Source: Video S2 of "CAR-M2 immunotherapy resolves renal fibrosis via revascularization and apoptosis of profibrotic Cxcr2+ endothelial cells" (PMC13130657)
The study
The authors engineer macrophages with a chimeric antigen receptor (CAR) against FAP, a surface protein of activated fibroblasts, plus an IL-4-secreting sequence ("CAR-M2"), and test them in cell culture and in mice with renal fibrosis.

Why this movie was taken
It is part of the in vitro test of CAR-M2 against target cells. Human THP-1-derived macrophages carrying the CAR and the red fluorescent protein mScarlet (shown orange, labelled CAR-M2) share a dish with primary human renal fibroblasts labelled with GFP (green, labelled Fibroblast) and, per the caption, FAP-positive, in this assay by FAP lentivirus. Cells were mixed 1:1. One field, two merged fluorescence channels, live-cell microscopy. The methods give 24 h of culture with images at 1 h intervals, but the file has more distinct frames than that, so this movie's timing is uncertain. No clock or scale bar is visible.

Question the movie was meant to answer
How do CAR-M2 macrophages and FAP-positive fibroblasts behave when cultured together, and are fibroblasts engulfed?

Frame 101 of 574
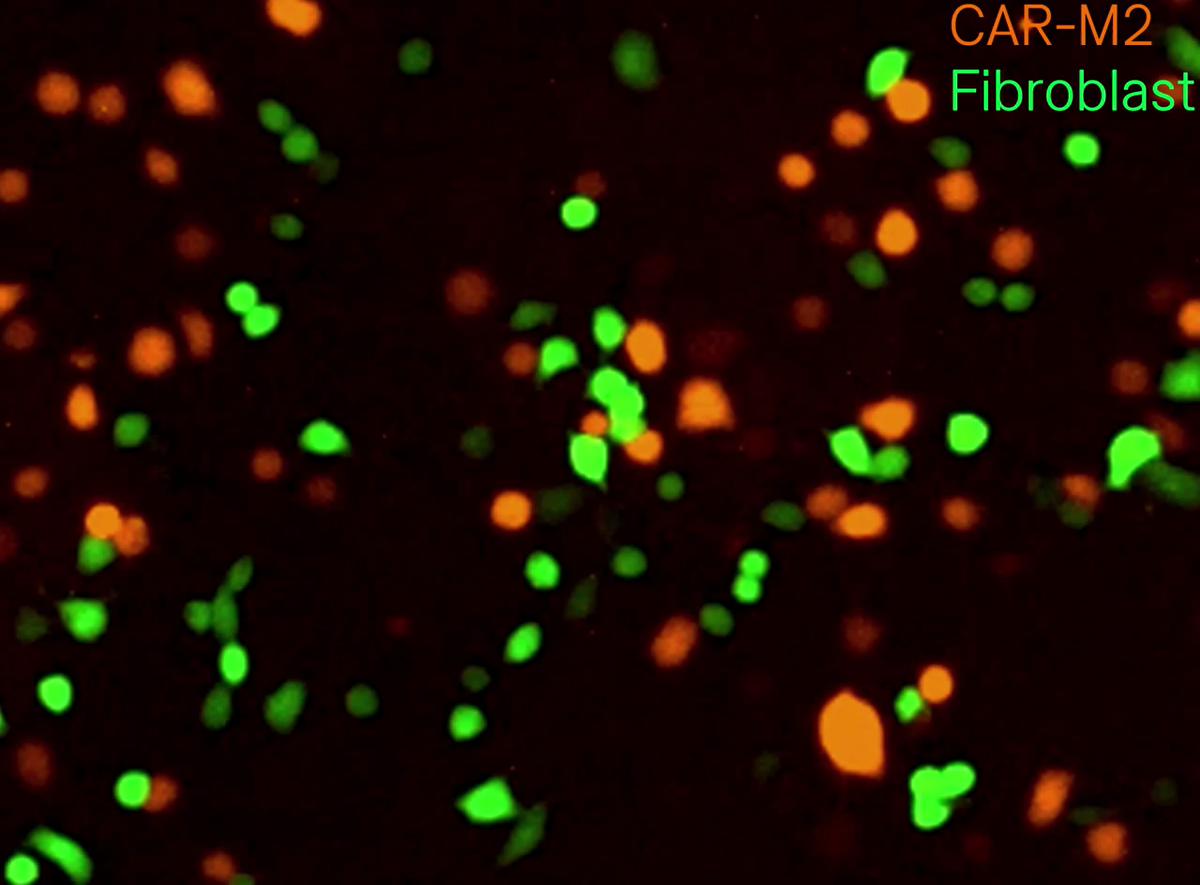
This dish pairs a hunter with its intended target. The THP-1-derived macrophages carry a receptor against FAP, a surface protein of activated fibroblasts, and also secrete IL-4; the mScarlet reporter marks them. The renal fibroblasts carry GFP and are made to display FAP. In other CAR macrophages, receptors clustering on bound antigen trigger kinase signalling and actin remodelling, so that a phagocytic cup closes around the target or bites off pieces of it. IL-4 normally steers macrophages toward a repair-type, M2-like state, so the test is whether these cells still seize and engulf fibroblasts.

At this point the two populations are intermixed, and most cells of both are separate. Most fibroblasts are compact and rounded, with only a few tapering to a point, so they are not spread like well-attached fibroblasts; recent plating or stress could explain that. Their GFP varies widely, probably through unequal expression or focal height. Several macrophages already touch fibroblasts, most notably around a central fibroblast cluster, where the two reporters overlap slightly at one border. That could be an early grip or simply one cell lying over another. No fibroblast is clearly enclosed, so contact is established here but engulfment is not.

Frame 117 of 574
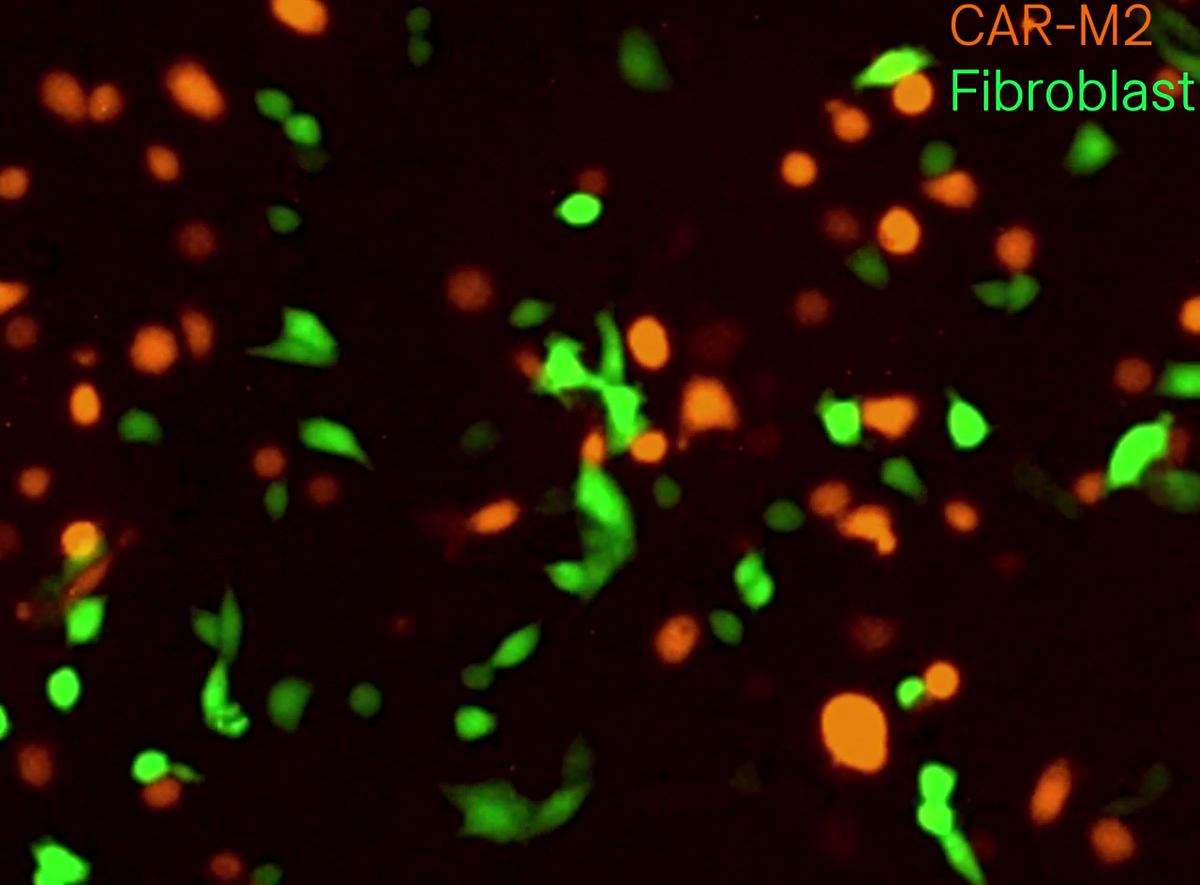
The fibroblasts are attaching and spreading, which favours recent plating over stress as the reason they looked round. Rounded cells flatten into angular or spindle shapes with tapered processes, and those in the central cluster stretch out and join into a chain. Integrin adhesion and actin-driven protrusion probably power this. The thinner cell bodies would also explain why some GFP signals look dimmer, without any loss of cell content.

Most macrophages stay compact and nearly in place, but a few are becoming motile. One below the central cluster rounds out of its sphere and pushes a thin, faint fan away from the nearest fibroblasts, so it looks like exploration rather than attack. The small macrophage wedged in the cluster is now elongated but still distinct. At the left, an elongated macrophage and a round one overlap dim GFP, which could be gripping or simple stacking. A lumpy fibroblast at lower left is blebbing with no macrophage touching it. Engulfment is still not shown.

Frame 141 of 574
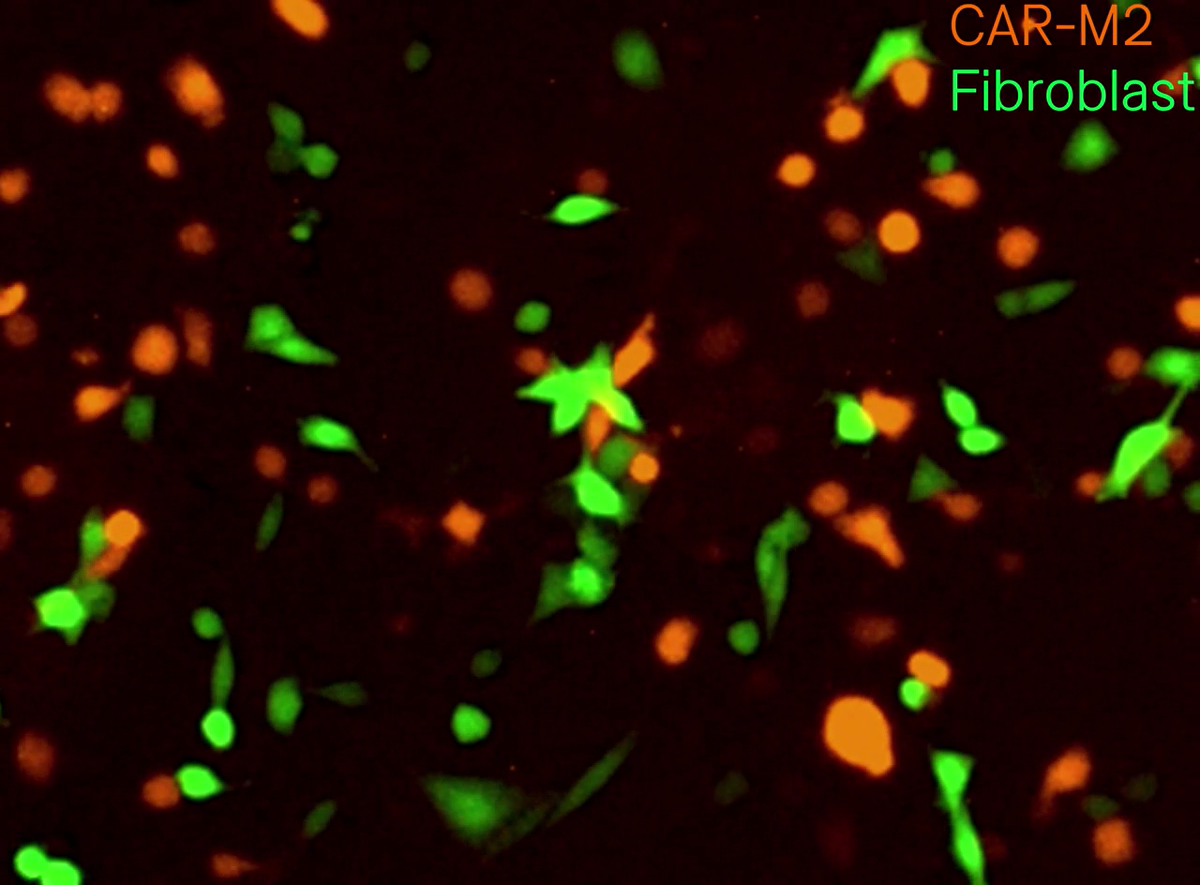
Macrophage contact with the central fibroblasts is growing, and one macrophage is lost there. A large macrophage beside the cluster sends out an arm that touches a neighbouring macrophage, withdraws it, and then disappears between consecutive images. The mScarlet around the cluster drops by about a third, as much as that cell carried, and no comparable cell appears elsewhere, so it more likely detached or died than crept onto the fibroblasts. Another macrophage elongates against the cluster's edge, where mScarlet overlaps GFP. CAR binding to FAP could drive this, but ordinary adhesion and crawling would look alike. The fibroblasts stay bright and draw together into a star-shaped group, so engulfment is still unproven.

At the left, a round macrophage slides off dim GFP and leaves a fibroblast behind, which favours stacking over uptake. The lumpy fibroblast smooths out, so its blebbing was reversible. Elsewhere, a small fibroblast shrinks and breaks up with no macrophage touching it, suggesting contact-independent death. To the right, another rounds and becomes two smaller bodies, probably by dividing.

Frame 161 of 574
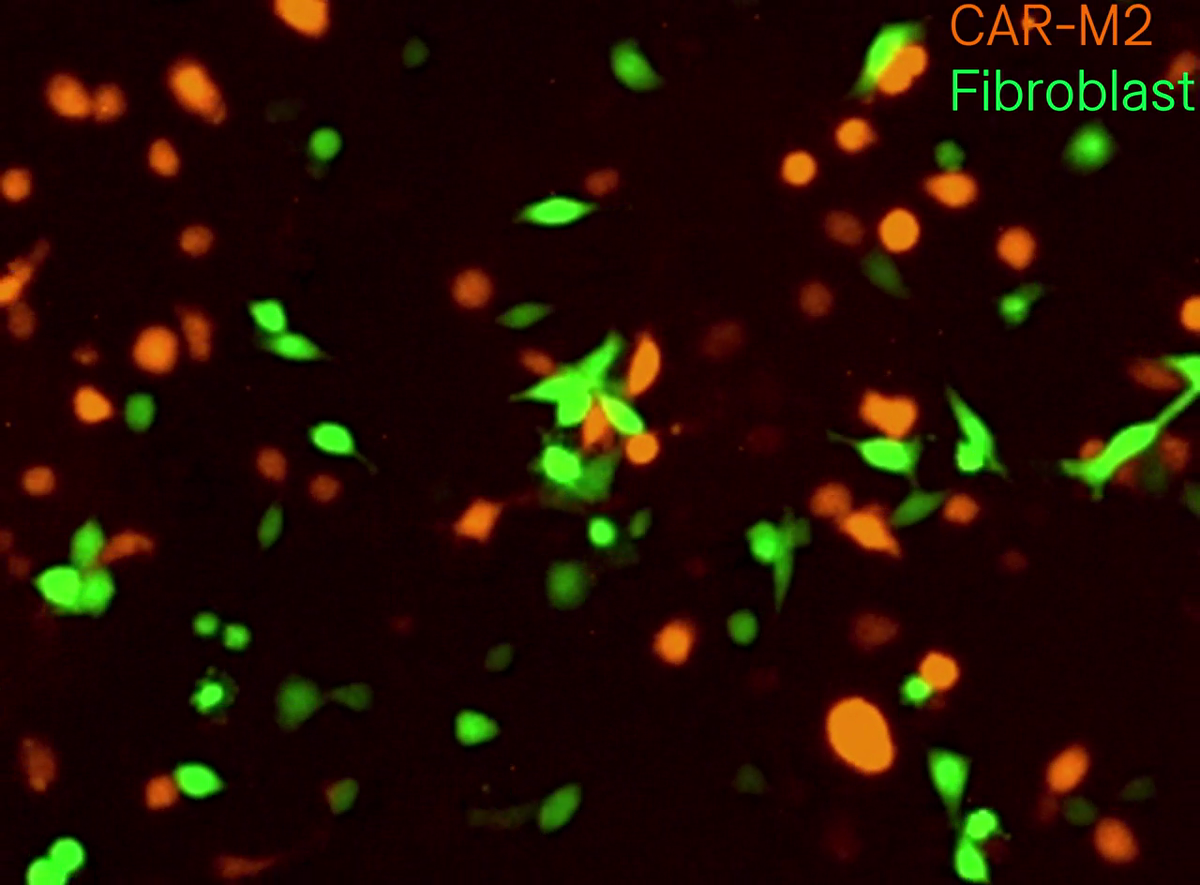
Several fibroblasts are now contracting, and some probably dying, mostly without a macrophage touching them. At the bottom, a large, dim, well-spread fibroblast pulls into a bright, blebbing body and is soon gone from its spot, leaving a faint trace; it probably died or detached. At lower left, another becomes ringed by small blebs. Actomyosin contraction would concentrate GFP into a thicker body, explaining the brightening; caspase activity may drive it. Secreted factors, transduction stress or some rounding for division remain possible, as does contact with a dim, out-of-focus macrophage.

Contact does not reliably lead to uptake. At the left, a round macrophage crosses the fibroblasts, its mScarlet overlapping GFP, and leaves them bright and intact; the macrophage itself then vanishes with its mScarlet, so macrophages also detach or die. Right of centre, a fibroblast spreads into a spindle while beside a macrophage. The better candidates are at upper right, where a macrophage moves onto a fibroblast, and at lower right, where a small touched fibroblast turns notched, then ragged. Neither is enclosed. The likely daughter cells are respreading, which supports division.

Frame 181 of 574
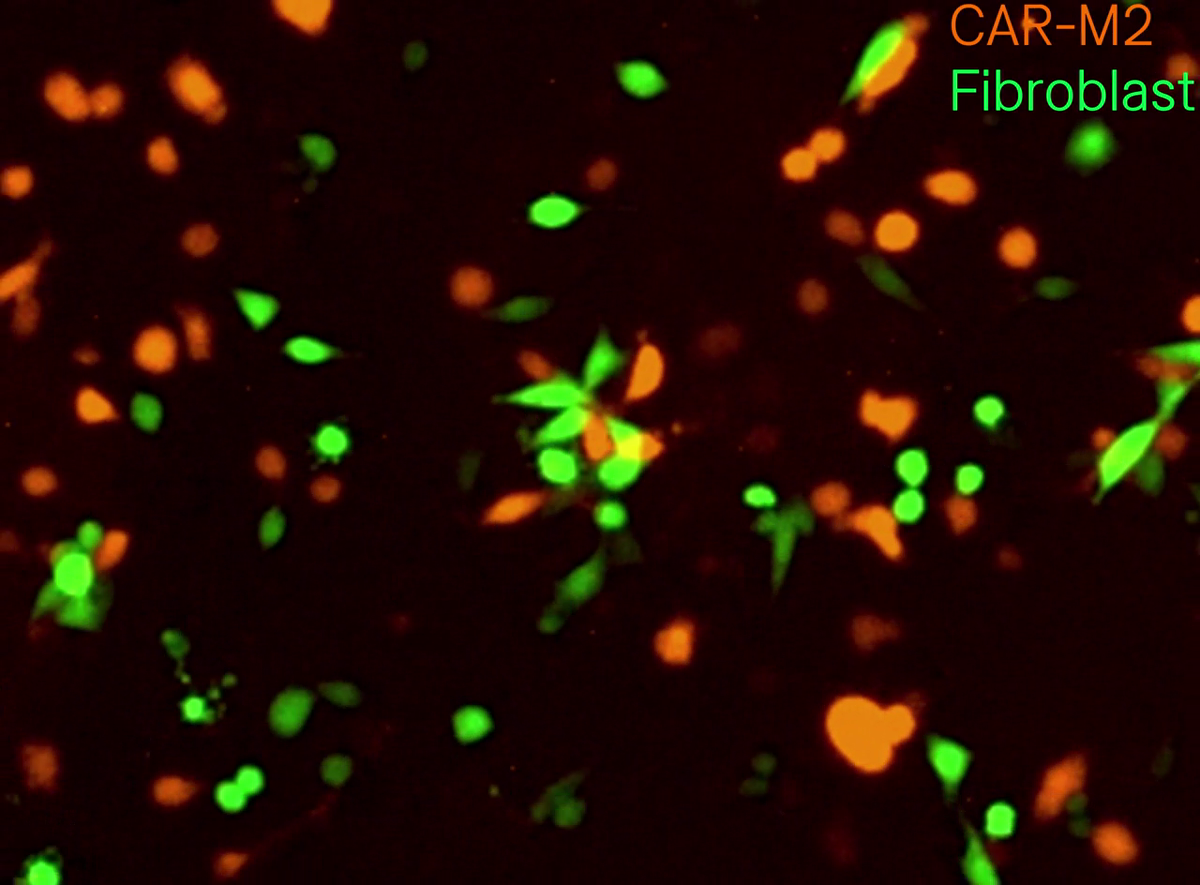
The strongest engulfment candidate so far appears at lower right. The small ragged fibroblast is carried with its macrophage against the giant macrophage; its GFP overlaps mScarlet at their junction, then dims at the edge and vanishes. Uptake followed by acidification, which quenches GFP, or digestion would fit, but so would lysis or slipping underneath, since it is never seen enclosed. The two macrophages now share an outline. IL-4 drives macrophage fusion in other systems, though here they may only be pressed together. At upper right, a dim fibroblast beside another macrophage also disappears.

Other contacts leave fibroblasts intact: one macrophage stretches along a bright spindle, and another moves onto the central cluster, where strong overlap is probably stacking. Right of centre, a forked fibroblast rounds into two separating bodies, probably by dividing; at lower left, one does likewise beside a macrophage. Meanwhile the bleb-ringed fibroblast breaks into scattered fragments and others bleb without visible macrophage contact, strengthening the case for contact-independent apoptosis.

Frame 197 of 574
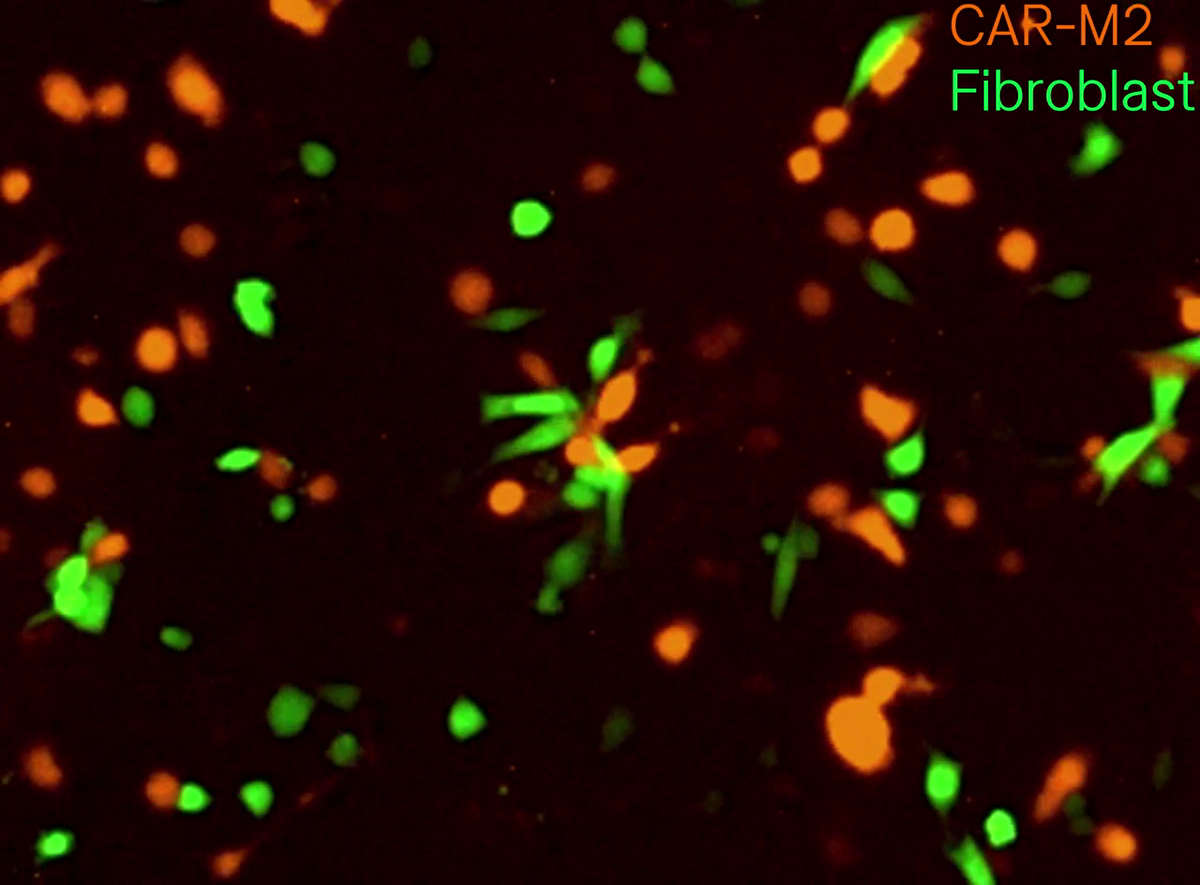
Fibroblasts are being lost while others survive macrophage contact. In the central cluster, a bright rounded fibroblast near a macrophage vanishes abruptly, leaving faint GFP specks. The macrophage rounds up but shows no GFP inside, so lysis or detachment fits at least as well as engulfment. Right of centre, two round fibroblasts disappear together, only one of them close to a macrophage, and the fragmented cell at lower left disperses with none touching it.

Left of the cluster, what is probably the blebbing fibroblast sheds debris, reaches a macrophage, then smooths and elongates beside it, so blebbing there was not terminal. Small GFP pieces now sit on that macrophage's rim, so it has probably captured debris or bites; other CAR macrophages nibble live targets far more often than they swallow them (PMC6008046). The strong central overlap shrinks as cells shift, which supports stacking.

The suspected daughter pairs separate, and the pair right of centre respreads, supporting division. The small macrophage now bulges away from the giant one, joined by only a narrow neck; this weakens the earlier suggestion of fusion, and simple pressing together fits better.

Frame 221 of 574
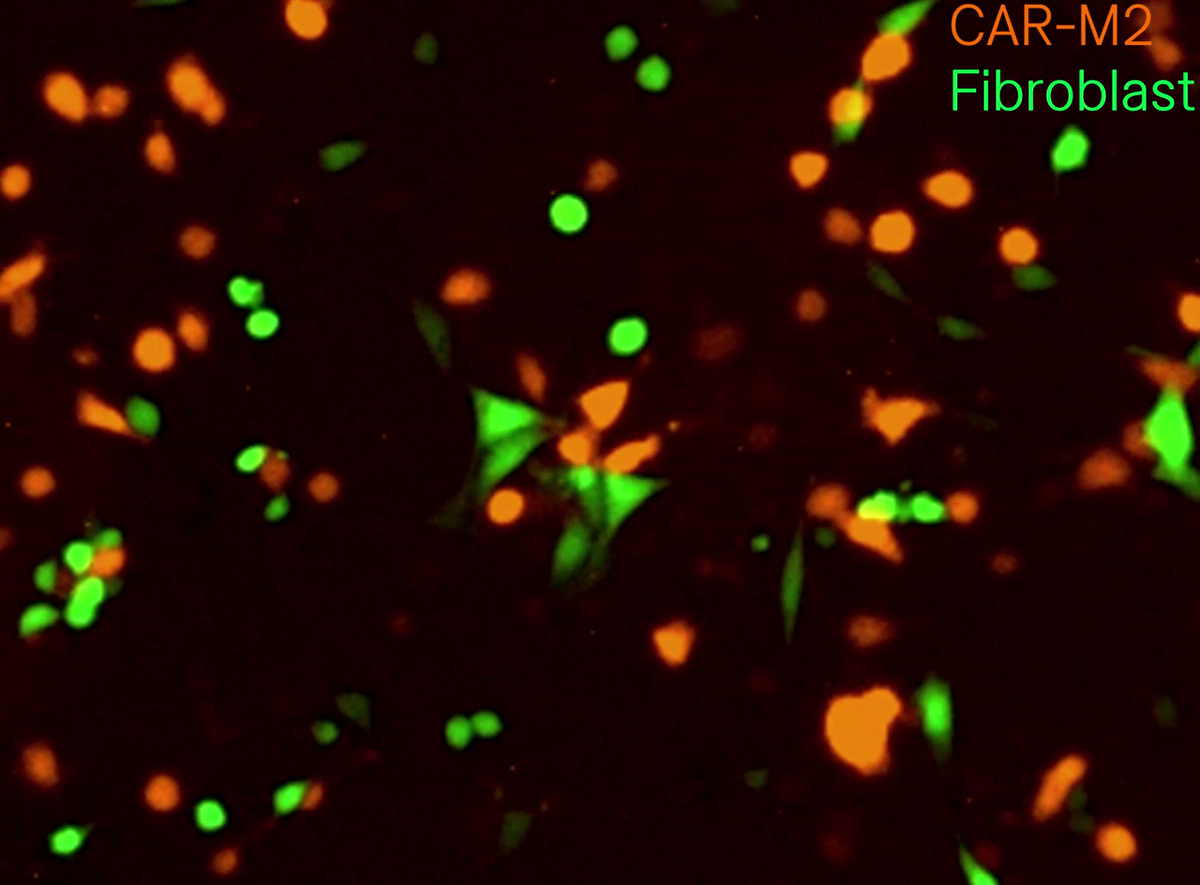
Fibroblast death near macrophages now has its clearest example, though engulfment remains unproven. Right of centre, the respread pair abruptly contracts into a bright, blebbing mass, then separates into two lumpy bodies among macrophages; one overlaps mScarlet. CAR-triggered attack is possible, but so are apoptosis beside bystanders or mitotic rounding. At upper right, a spindle rounds and separates into two bodies, and one ends up overlapping the next macrophage, its GFP still bright: division followed by gripping or stacking, or a piece pulled off.

Contact-independent death continues: a dim fibroblast at lower left breaks into specks that disperse, and a small one at lower right turns ragged and vanishes, both untouched. The left cluster retracts into beads around a macrophage.

Yet central fibroblasts flatten into broad triangles against macrophages, and left of them a bright fibroblast survives beside the macrophage that keeps GFP debris on its rim, so contact is not reliably lethal. An isolated fibroblast near the bottom becomes two round bodies, probably by dividing. The small macrophage pulls clear of the giant one, linked only by a thin strand, before their outlines join again; that full parting argues against the two having fused.

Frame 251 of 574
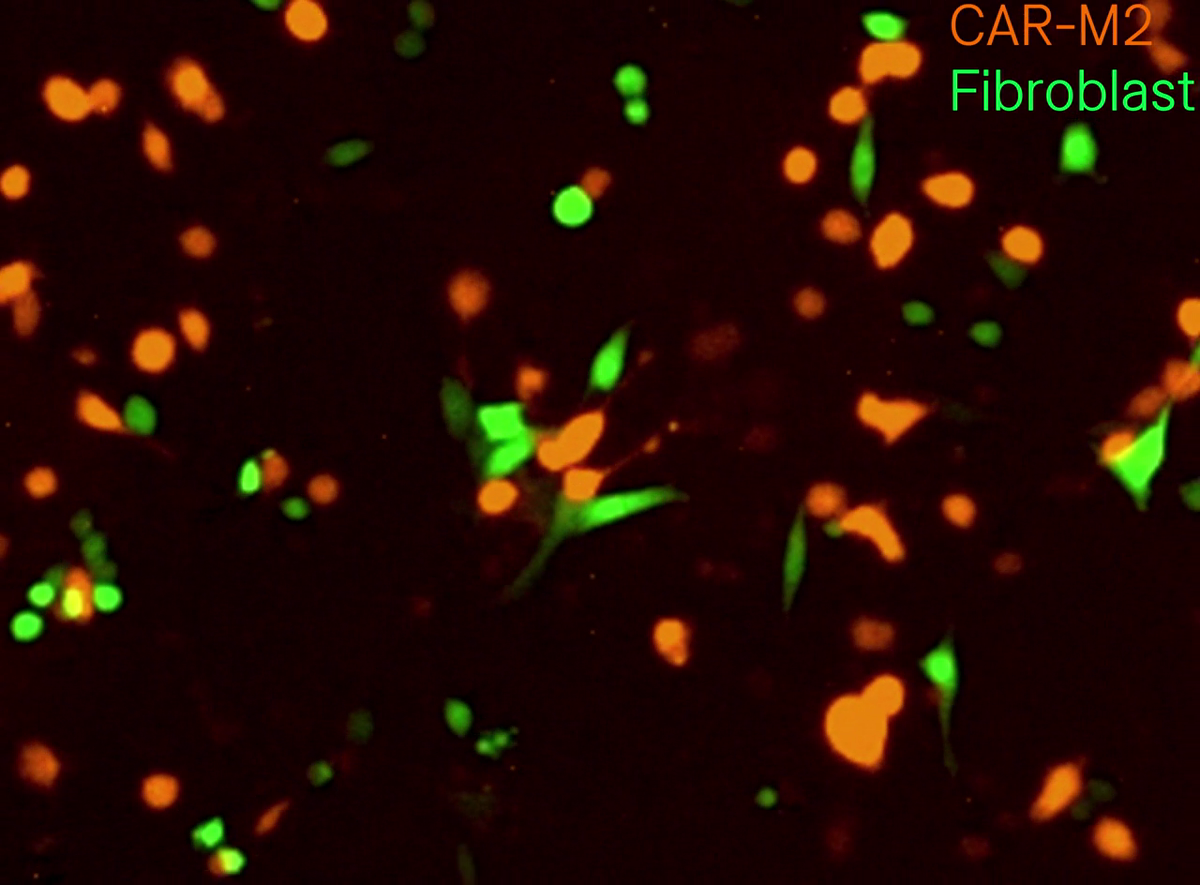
Macrophage contact now gives opposite outcomes. Right of centre, the two blebbing bodies vanish one after the other, the one overlapping mScarlet first. No GFP remains visible in the macrophages, so death with detachment or lysis fits as well as uptake and quenching. At upper right, the overlapped fibroblast slides out bright and spreads into a spindle, which favours division followed by stacking over a torn-off piece.

The best engulfment candidate is now in the left cluster, where fibroblasts round up around a macrophage and concentrated GFP lies within its mScarlet outline. It could still sit above or below.

Central macrophages extend thin processes, then one shortens, leaving a beaded strand, probably a retraction fibre. Beside them a long-rounded fibroblast spreads into a spindle, so it was viable.

Contact-independent loss continues: a round pair at the left and a lone cell at lower left disappear untouched. One presumed daughter near the bottom respreads, then blebs apart.

